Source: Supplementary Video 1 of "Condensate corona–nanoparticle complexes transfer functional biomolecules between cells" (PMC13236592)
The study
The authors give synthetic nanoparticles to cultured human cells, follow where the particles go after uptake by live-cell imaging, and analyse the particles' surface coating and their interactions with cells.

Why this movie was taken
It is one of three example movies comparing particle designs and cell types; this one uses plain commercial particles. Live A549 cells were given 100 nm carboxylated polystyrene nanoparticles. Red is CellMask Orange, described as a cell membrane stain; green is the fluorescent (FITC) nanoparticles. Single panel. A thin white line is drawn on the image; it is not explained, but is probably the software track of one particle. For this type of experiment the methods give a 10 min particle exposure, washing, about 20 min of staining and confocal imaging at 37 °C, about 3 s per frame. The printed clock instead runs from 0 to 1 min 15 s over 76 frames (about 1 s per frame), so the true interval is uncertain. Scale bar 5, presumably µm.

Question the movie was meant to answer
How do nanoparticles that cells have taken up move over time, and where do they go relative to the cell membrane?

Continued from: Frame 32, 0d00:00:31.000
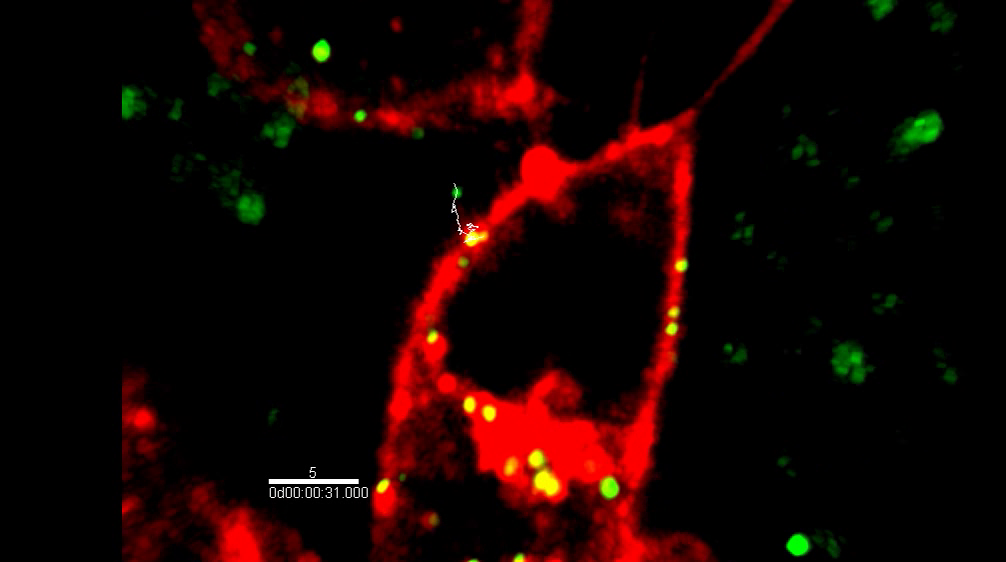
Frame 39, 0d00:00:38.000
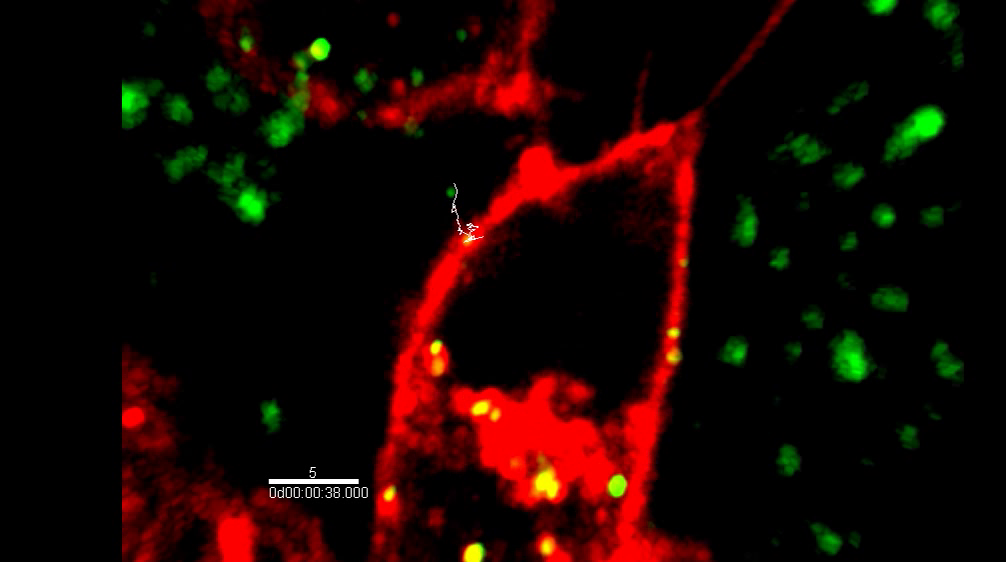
The two endosomes at the hub's edge remain neighbours: their spacing falls from about 1.2 to 0.7 µm at 32 s, rebounds at 33 s, then varies between about 0.75 and 1 µm. Loose tethering, jostling and focus changes fit this better than release from each other. The hub keeps its three lower particle signals until 37 s, the strongest run of perinuclear retention so far. At 38 s two nearly vanish as the outside patches return, so this is a focal jump, not export. The CellMask-poor particle at its lower right stays paused within about 0.5 µm.

Near the lateral border, two particle signals about 1 µm apart now share one CellMask-rimmed oval, suggesting a multi-particle endosome or two pressed together. On the opposite border, the pair's apparent slide is a swap: the upper member fades while a third, faintly present at 31 s, replaces it.

At the tangle, the elongated signal resolves into two particles by 37 s before both dim. The outer particle has still not approached.

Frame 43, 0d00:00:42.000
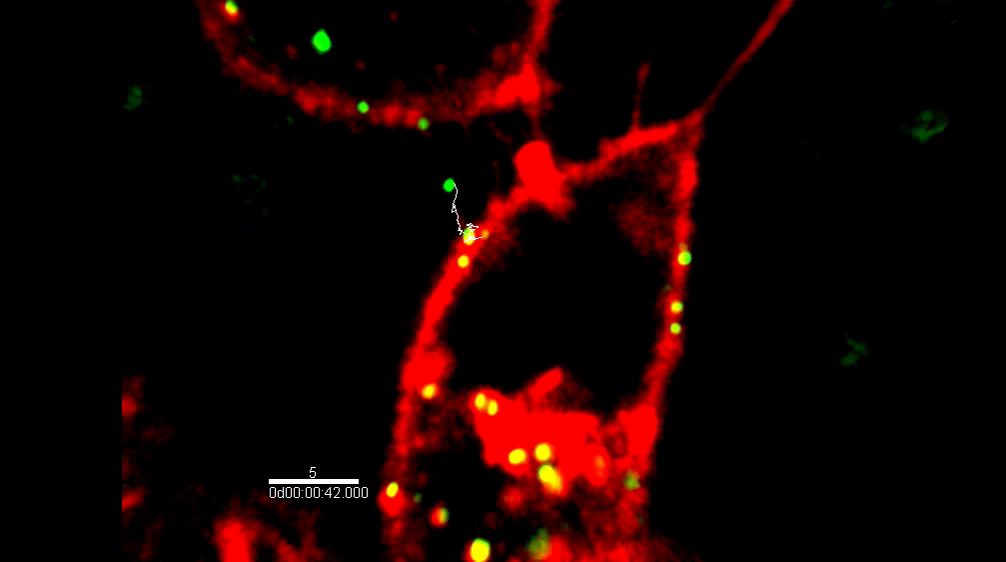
The hub has kept its cargo. Its two lower particle signals that nearly vanished at 38 s brighten almost in place to give three clear endosomes at 42 s, as the outside patches fade first gradually, then abruptly. This confirms a focal change rather than export. The hub-edge pair also stays together, its spacing varying between about 0.8 and 1.1 µm.

Near the lateral border, two particle signals in one CellMask-rimmed oval give way at 39 s to a single signal ringed by membrane. That strengthens the case for enclosure in an endosome, although turning, rearrangement or focus could each hide the second signal. It dims by 41 s, and the particle seen about 1.5 µm away at 42 s may be another.

The opposite border pair again only seems to slide: its upper member becomes the lower of the pair while a faint third brightens above.

The CellMask-poor particle at the hub's lower right drifts about 0.7 µm toward the border by 41 s, suggesting its pause ended, then dims; this allows for a common shift of the outside patches by about 0.3 µm, which is stage drift. The outer particle brightens without approaching.

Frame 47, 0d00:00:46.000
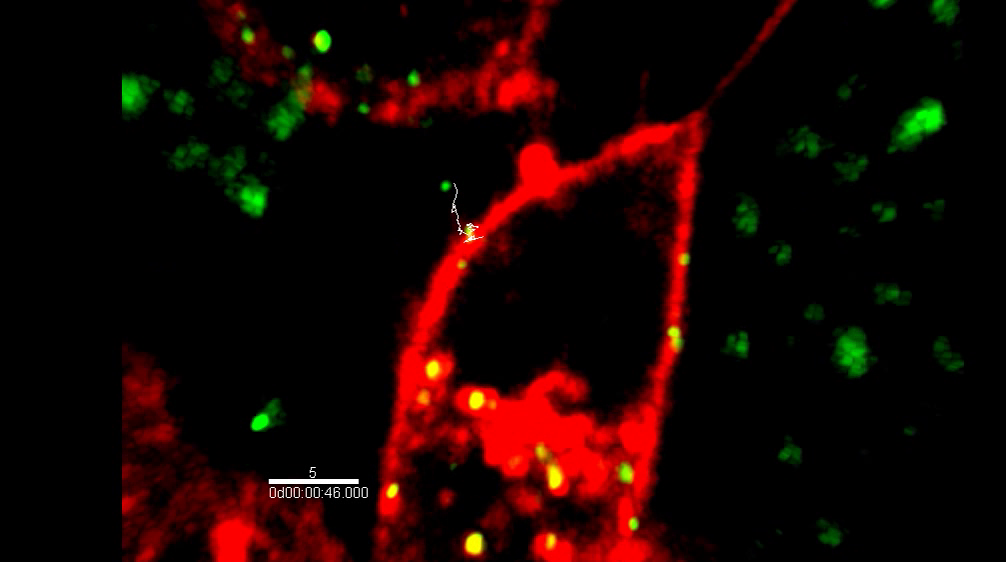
The hub keeps its cargo through another focal jump at 43 s, when the outside patches return and then stay fairly steady to 46 s. The hub-edge pair holds about 0.9-1 µm apart while one member dims, and the leftmost lower endosome fades in place, so neither merging nor export is supported.

With focus steadier, one movement stands out on the border facing the large patch field. One particle stays fixed while another below it closes from about 1.2 to 0.6 µm. Short transport or sliding along the membrane is likely, though unresolved neighbours could contribute. On the lateral border, a CellMask-rimmed endosome brightens nearly 2 µm from the earlier particle; both sites hold signal from 44 s, ruling out a simple jump.

Outside, a CellMask-poor particle appears at 45 s and another, or the same one about 2 µm on, lies beside a patch at 46 s, fitting diffusion. The outer particle near the line's end still has not approached.

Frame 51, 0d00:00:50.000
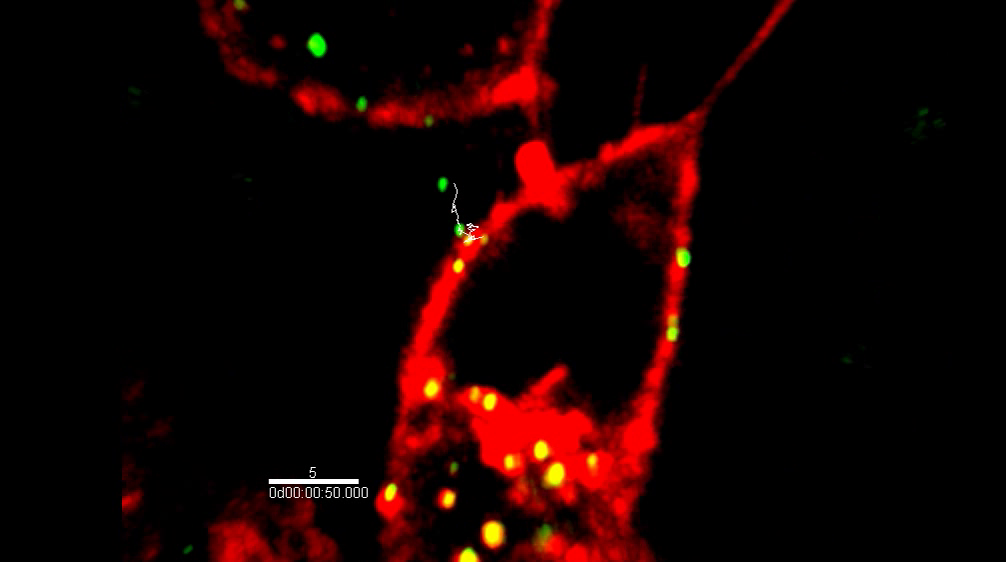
Among mostly retained cargo, the cell shifts a few endosomes locally, and some of this happens before the abrupt focal jump at 50 s. Below the hub, two apposed CellMask-positive, particle-bearing bodies separate from about 1 to 2 µm by 49 s and stay apart, probably undocking. Beside the lateral border, an endosome's particle signal elongates at 48 s, then shifts about 1 µm along the border. Motor pulling is plausible, though neighbours or focus could contribute. Three lower hub particles end nearly in place, while the hub-edge pair exchanges brightness, not position.

At the tangle, a particle drifts about 0.6 µm outward and loses CellMask overlap. This could be loosening from the membrane, but another remains there, so a swap is possible. This may be the tracked particle, since the outer one has not followed the path.

Outside, a CellMask-poor particle appears about 6 µm from the previous one within 1 s. If it is the same, that fits free diffusion at this size.

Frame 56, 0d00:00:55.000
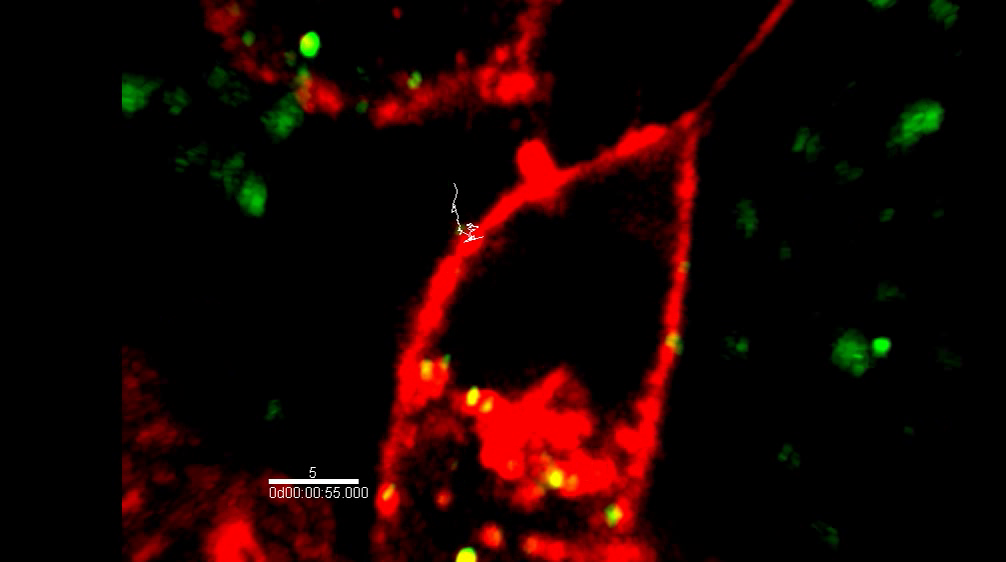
The hub is still holding its cargo: particle signals along its lower side dim as focus moves toward the outside patches, then reappear almost in place when focus returns at 54 s. The hub-edge pair closes from about 1 to 0.5-0.6 µm, then reopens by 55 s, so tethered jostling still fits better than fusion. The two bodies that separated below the hub remain about 2 µm apart, supporting undocking. One keeps its CellMask signal while its particle signal dims, probably because the particle occupies another level of the vesicle.

Beside the lateral border, the endosome alternates between compact and elongated with focus, so my motor-pulling reading at 48-50 s is now weaker.

Near the opposite border, a particle that shifts only about 0.6 µm between 51 and 53 s then leaves its place. A faint signal lies about 1.3 µm farther on at 54 s and a bright one about 2.4 µm from the start at 55 s, so one fast-moving endosome is likely, although a different particle remains possible.

The tangle particle stays outside the membrane until focus changes, without drifting further; the outer particle has not approached.

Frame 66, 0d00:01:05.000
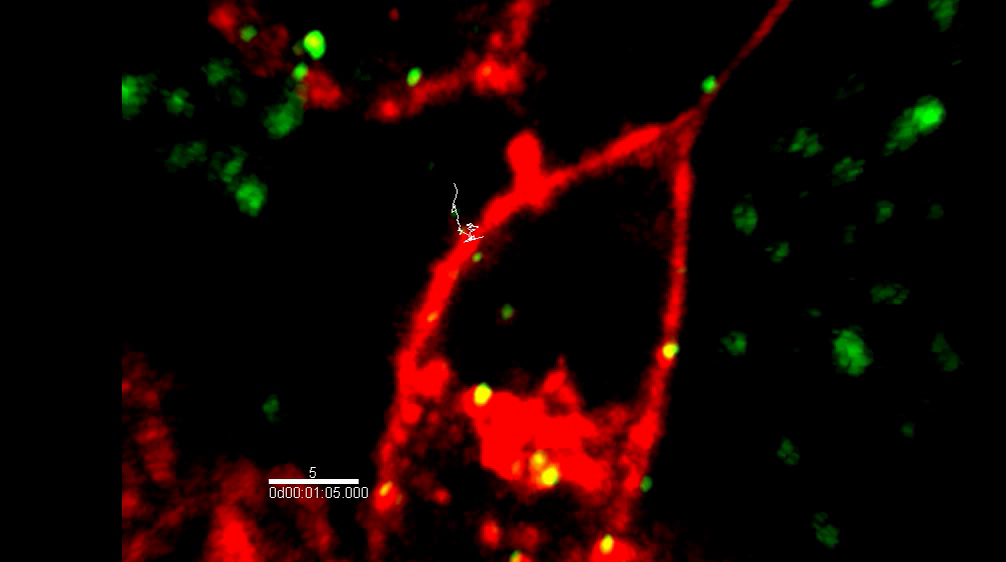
The cell now sends cargo on a long, fast run. At 57 s a particle-bearing spot stands apart from the endosome beside the lateral border, which remains. The spot runs up the border at 1-2 µm/s, passes a stationary particle at 59 s, turns inward over the presumed nucleus and parks at 62 s after almost 8 µm. Speed and persistence fit motor-driven transport along microtubules, although the signal is faint at 61 s, so a link between different particles is not excluded. Parked, it stays within about 0.3 µm. It probably lies above or below the nucleus, since 100 nm particles exceed nuclear-pore limits.

The cell probably also releases a border particle from local confinement, or carries it outward. Between 57 and 65 s, the tangle particle moves steadily about 0.7 µm along the straight part of the line, persisting through the focal change at 63 s. This supports it as the tracked particle and favours confinement followed by outward motion. The outer particle shifts similarly, keeping its spacing near 2.9 µm. A shared filopodium or moving membrane tether could carry them; free diffusion should be faster and uncoordinated.

The hub-edge pair becomes one large signal at 58 s and stays so through the focal change. Close docking or fusion is plausible, although one endosome may lie above the other. The lower hub keeps a cluster of cargo.

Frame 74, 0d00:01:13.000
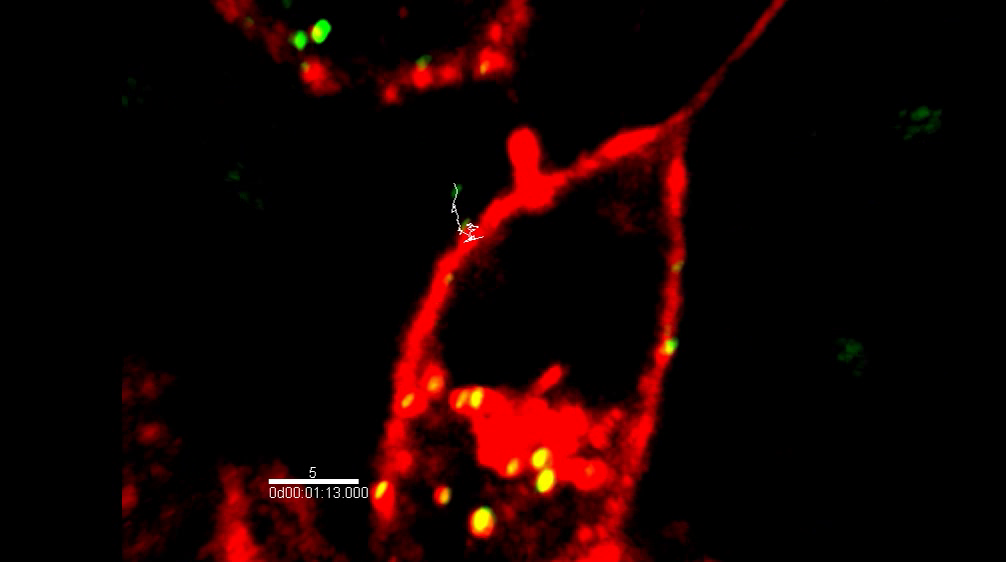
The cell shows a second long cargo run. Between 67 and 73 s, one particle leaves the neighbourhood of a stationary endosome and travels along the lateral border past the hub's level. It covers about 5.5 µm at about 0.9 µm/s on average (0.4-1.6 µm per second), always in the same direction and through changes of focus. That speed and persistence fit motor-driven transport along microtubules just inside the membrane. A second particle probably runs the opposite way from near the tangle, covering almost 4 µm between 68 and 72 s, although neighbours could have been linked. Opposing runs would suggest that both kinesin and dynein can act along this border.

The particle parked over the presumed nucleus holds its place until 70 s. At 71 s it is gone and a brighter particle with a CellMask halo lies about 2.5 µm away toward the border; a return run is likely, though another vesicle coming into focus is possible.

At the hub, cargo along the lower side stays local. The edge pair, single at 65 s, is resolved again at 69 and 73 s, so fusion is not supported.

The presumed tracked particle moves another 1.2 µm or so outward, with a brief step back, nearly reaching the line's end, while another signal remains at the tangle. The nearby bud barely moves, so it probably does not carry the particle; a thin tether remains possible.

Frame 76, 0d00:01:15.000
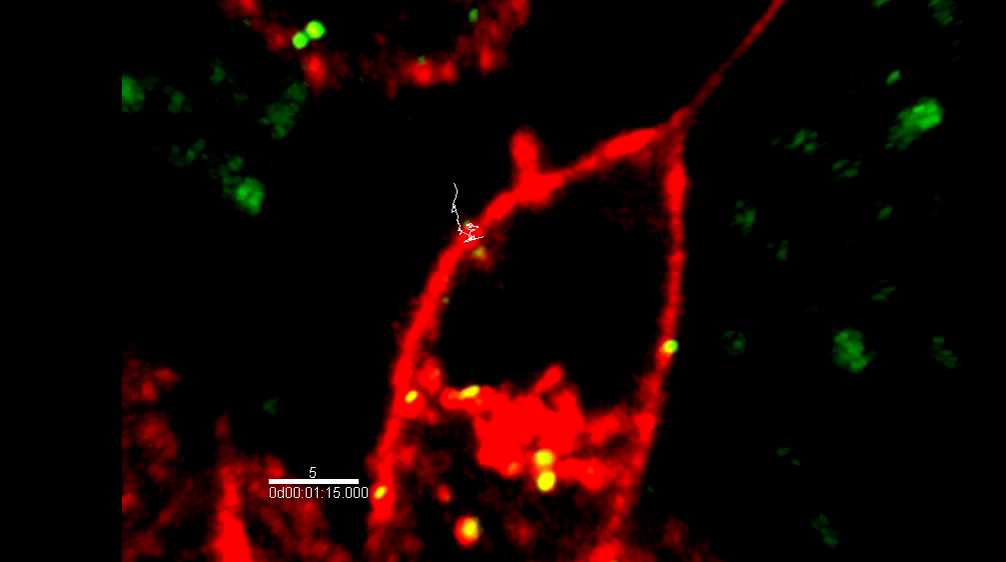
The cell ends the movie retaining most of its cargo near the nucleus, with the latest border run apparently over. The particle at the end of that run creeps about 0.4 µm by 74 s, then stays within about 0.2 µm even through a focal change, fitting a motor pause or tethering. The two brightest lower hub particles also hold position; a third dims while its CellMask-positive body remains. The hub-edge pair becomes one elongated signal, but it has separated after similar merging before, so fusion is not shown. The endosome below the hub shifts nearly 1 µm only during the change of section, leaving movement unproven.

The presumed tracked particle advances about 0.5 µm to the line's tip at 74 s, then disappears as the outside patches brighten. Its arrival supports the identification and an outward path after border confinement; loss of focus probably explains its disappearance. A particle with a CellMask halo now lies just inside the border at the tangle. It may be the vesicle that was over the nucleus, moving back to the border, or another entering focus; it does not demonstrate uptake.

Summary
A549 cells bind particles and take them up by endocytosis, and in other work they carry them inward in endosomes. CellMask, internalised by living cells, marks both surface and endosomal membrane. Here the cell already held particles at 0 s, many in CellMask-rimmed endosomes or at its perinuclear hub, and no entry event was seen. Most cargo stayed local: lower hub particles kept their positions at 24-26, 31-37 and 54-55 s. The hub-edge pair repeatedly merged optically and separated again, fitting tethering better than fusion. Repeated focal jumps (2, 14, 17-28, 38, 43, 50, 63 and 74-75 s among others) explain many apparent arrivals, departures and changes in overlap. Two bodies below the hub separated at 46-50 s. A particle beside an endosome ran almost 8 µm up the lateral border and over the nucleus at 57-62 s, parked there until 70 s and probably returned. From 67 to 73 s, another ran about 5.5 µm along the same border, then stopped. The presumed tracked particle was confined at the border, then moved outward about 2.5 µm at 57-74 s. Aggregates outside, probably on the substrate, kept their positions apart from a common drift of about 0.5 µm beginning at 38-40 s.

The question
The movie answers partly. Cell-associated particles mostly jostle within about 1 µm (24-26 and 31-37 s), with rare directed runs (57-62 and 67-73 s). Such intermittency is familiar: only about 10% of adenovirus capsids move in any 5-10 s window [PMC5983873]. At 1 s per frame the runs are about 0.4-2 µm/s, fitting motor transport; at 3 s per frame they would be a third of that. Particles were found at the border, in CellMask-rimmed endosomes (0, 26, 39 s) and at the hub. The line matches a particle going from border confinement outward (57-74 s); in a companion movie that the authors caption as release of internalised particles, a similar line follows a particle leaving a cell. Release is therefore the likely intended reading, but this movie does not show that the particle had been inside or became free. Bulk assays found no obvious release of 100 nm polystyrene from A549 cells [PMC9824409]. Without z-sections or organelle markers, surface and internal particles cannot be separated at the border, nor can lysosomal arrival be shown. Changing CellMask overlap often followed focus, so it does not demonstrate membrane crossing. The line's sideways branch also joins two neighbouring particles, so part of the tangle may be the tracker switching between them.

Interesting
1. The upper neighbour withdrew about 1.5 µm between 62 and 75 s, and its visible link to the central cell's membrane bud is gone. The tracked and outer particles moved toward it, keeping their spacing for part of the way, and started before most of the withdrawal. A thin protrusion may have carried them; on filopodia, virus particles ride actin retrograde flow at about 2 µm/min [PMC2518865]. The tracked particle went about 9 µm/min by the printed clock, or about 3 at 3 s per frame. This is a guess, because the thread was seen clearly only once. Fast volumetric imaging with membrane and actin labels, with blebbistatin or laser cutting of the tether, would test it.

2. Cargo ran both ways along the lateral border: two runs up it (57-62 and 67-73 s) and probably one the opposite way (68-72 s). Kinesin and dynein may both work there. I am fairly confident of the first two, less of the other. Tubulin labelling, nocodazole and motor inhibition would test this.

3. Hub-edge endosomes repeatedly closed and reopened (28-75 s), suggesting reversible tethering, or only motion in depth. Confidence is moderate to low. Rab5, Rab7 and LAMP1 imaging in 3D, with two-colour particles to detect content mixing, would distinguish these.

